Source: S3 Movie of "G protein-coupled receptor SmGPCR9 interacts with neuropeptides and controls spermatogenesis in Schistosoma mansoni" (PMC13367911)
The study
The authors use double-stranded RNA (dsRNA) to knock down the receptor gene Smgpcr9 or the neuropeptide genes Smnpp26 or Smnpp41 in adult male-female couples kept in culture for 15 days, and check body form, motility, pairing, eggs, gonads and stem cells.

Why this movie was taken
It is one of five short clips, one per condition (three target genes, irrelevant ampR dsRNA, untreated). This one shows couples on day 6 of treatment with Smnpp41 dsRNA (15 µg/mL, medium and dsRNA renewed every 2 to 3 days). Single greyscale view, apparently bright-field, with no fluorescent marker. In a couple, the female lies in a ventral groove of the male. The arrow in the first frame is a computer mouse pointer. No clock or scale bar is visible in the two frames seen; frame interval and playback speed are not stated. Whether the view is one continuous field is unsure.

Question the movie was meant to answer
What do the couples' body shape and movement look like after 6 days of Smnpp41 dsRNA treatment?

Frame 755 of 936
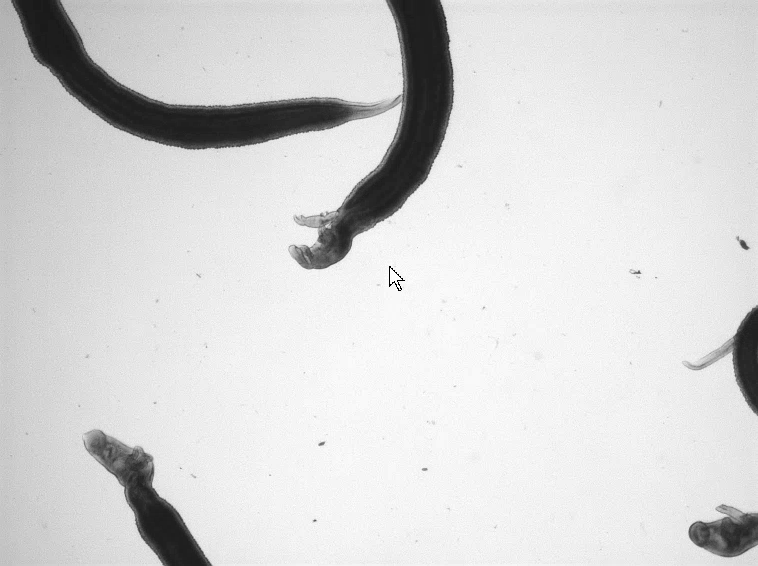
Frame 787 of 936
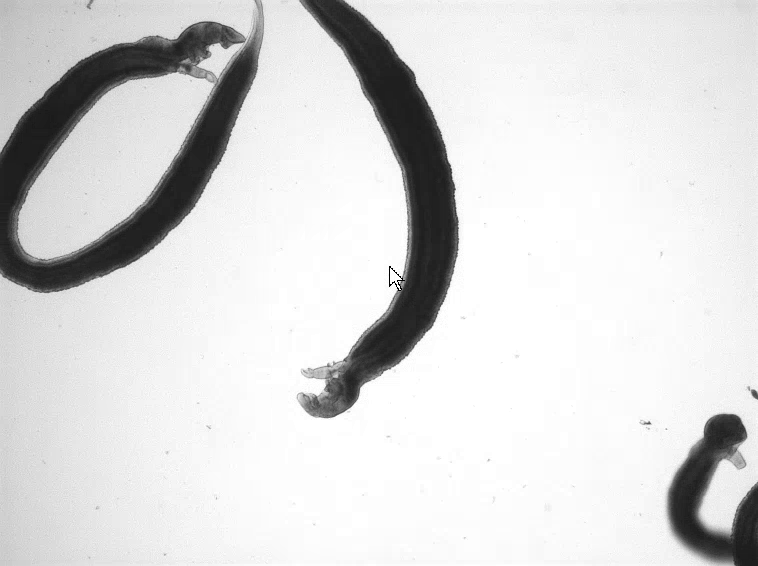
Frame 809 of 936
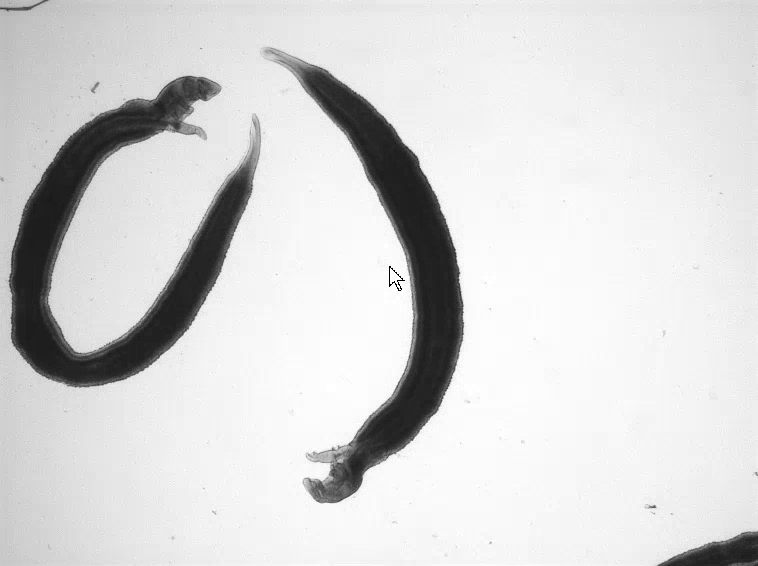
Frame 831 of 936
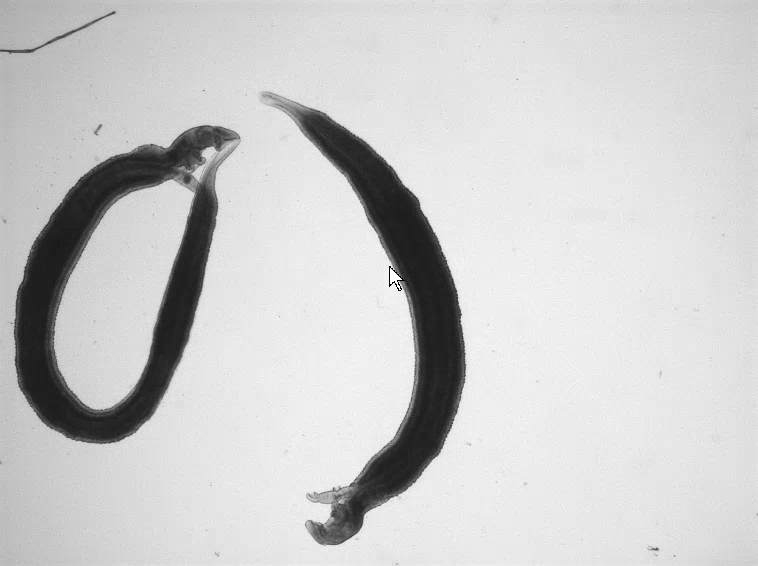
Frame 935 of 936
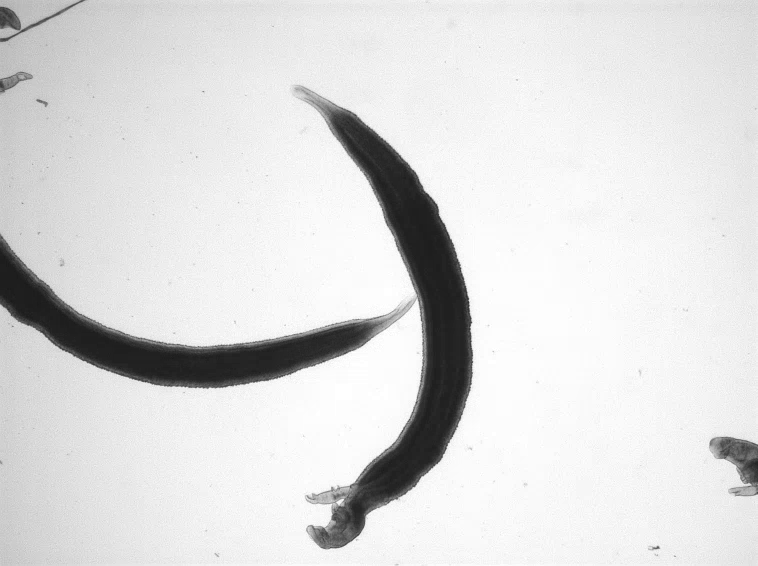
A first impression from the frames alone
A male closes into a ring and probably grips his own tail with his oral sucker. Seen: the male's head and tail tips meet by about frame 828 and are still together at 854. Meanwhile the ring widens, the rear body changes outline, and the pale tail is drawn out toward a broadened, rounded head end. By 881 they are apart and the head has curled inward. Tips that stay together while the body between them changes shape suggest real holding. Inference: the sucker can still seal on soft tissue, so the free heads in this clip need not mean the sucker muscle has failed. The worm may also fail to tell self from substrate, or its sucker may be taking the only textured surface in reach.

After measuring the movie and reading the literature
Male fluke briefly holds its own tail tip
In one event, a paired male blood fluke closed into a ring and its mouth sucker appeared to hold its own tail tip until the tip slipped out; a control male briefly caught a neighbour's tail in a similar way, so nothing here shows an effect of the treatment.

First, the limits. This is one event in one male, found in one of five movies. Nobody has counted such grips by condition, the frame rate is unknown, and suction was not separated from clasping. The test for tail stretching came out weak.

A male schistosome has a muscular oral sucker around its mouth and a thin, pale tail end. In this clip of couples treated with Smnpp41 dsRNA, one male bends into a ring until his ends meet. The first reader thought the sucker held the tail. At full resolution that is probably right.

Contact begins at frame 811, earlier than reported, and lasts to about 873. At first the tail tip lies along the open face of the sucker. The sucker then spreads into a cup with the tip visible inside, and at 865-871 it is seen in profile with the tip between its lips. Meanwhile the ring's opening grows 2.2-fold, mostly with a still stage. The best evidence for holding is movement: late in the contact the head goes left and the tail base right, yet the tip stays in the cup, and when the head drops 29 px the tip drops 34 px. Once free the tail straightens within two frames, though it could do so actively.

Several measurements are less kind. Tip positions were placed by hand, and inside the cup where hidden. The tail slides within the sucker as contact shrinks. Through 847-859 the visible tail is shorter than before contact; only at 863-871 is it longer, by 10-25% depending on the baseline, near the placing error.

The broader reading is not secured. This male's sucker can close on soft tissue; that says nothing about plastic, or about other males with free heads. Loss of self-recognition is not supported: in the ampR control a neighbour's tail tip is caught at a male's oral end for about 8 frames and bends as it pulls away. The ring was also almost closed at 781-795 without a grip and reopened, which suits a chance meeting. The other four clips showed no self-grip, but they are short.

The paper describes bending and reduced motility and says dish attachment was monitored; I found no attachment result and no mention of this hold. Figure 5 shows what look like the same two males with the ring open. The nearest paper opened, PMC10276032, scores attachment to the dish only.

My view: a real event, most likely an ordinary sucker response to soft tissue. Blind counts of self- and neighbour-grips in all five conditions would test any treatment effect.

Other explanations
1. Overlap of two bodies at different depths: about 0.05. For: single bright-field projection. Against: both tips look sharp (by eye; focus was not measured), tip inside the cup and then between lips in profile, tip moving with the head. 
2. Tail actively curls to follow the head, or is only stuck by mucus, with no sucker hold: about 0.2. For: tails curl actively in S2 and in S5; stretch is near measurement error; early contact is side by side; the straightening on release could be active. Against: tip inside the sucker cup; head and base move in opposite directions while the tip stays. 
The next three concern why the sucker held, and may overlap with the best explanation. 
3. Failure to tell self from substrate, caused by Smnpp41 knockdown: about 0.05. For: free heads and one self-grip in this clip. Against: n = 1; the ampR control catches a neighbour's tail; nothing here shows that normal worms avoid themselves. 
4. Sucker taking the only textured surface in reach: about 0.1 as a contributing cause; not testable here. 
5. Feeding or probing by the mouth: about 0.1; nothing is seen to pass into the mouth.

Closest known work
Nearest opened: PMC10276032 (passages), a control study of RNAi in adult S. mansoni. Same: cultured couples, scoring of attachment to the dish and motility; no dsRNA effect on attachment (data not shown). Differs: no sucker contact with the worm's own or another worm's body in the passages read. 
PMC13367911 (source, passages): same movie; reports bending and motility, not sucker contact. 
PMC10522684 (opened, passages): secretions of the opposite sex increase movement; no gripping. Its reference list names a 2014 paper on protein kinase C/ERK and attachment in S. mansoni, not opened (lead only). 
PMC12818732 (opened): no match for sucker, coil, curl or attach. 
PMC3542114 (search abstract only, not opened): active protein kinase A in the suckers. 
Searches in checks returned no report of a schistosome holding its own tail; title-and-abstract searching would miss a passing remark. That the suckers attach to surfaces and tissue is established knowledge. Left as new: one filmed example with the worm's own tail as the target.

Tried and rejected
Overlap at different depths was judged unlikely from the profile view and the tip moving with the head; focus itself was not measured. Stage motion as the cause of ring widening was rejected after about frame 837. The first automatic tail trace gave false values of about 100 px at 823-839 because the path ran through the head, and was replaced by fitted midlines checked on pictures. A second possible grip, a male head over the female's body at 621-665, is the head passing across her and out the other side. Self-grip in curled Smnpp26 worms was looked for and not found.

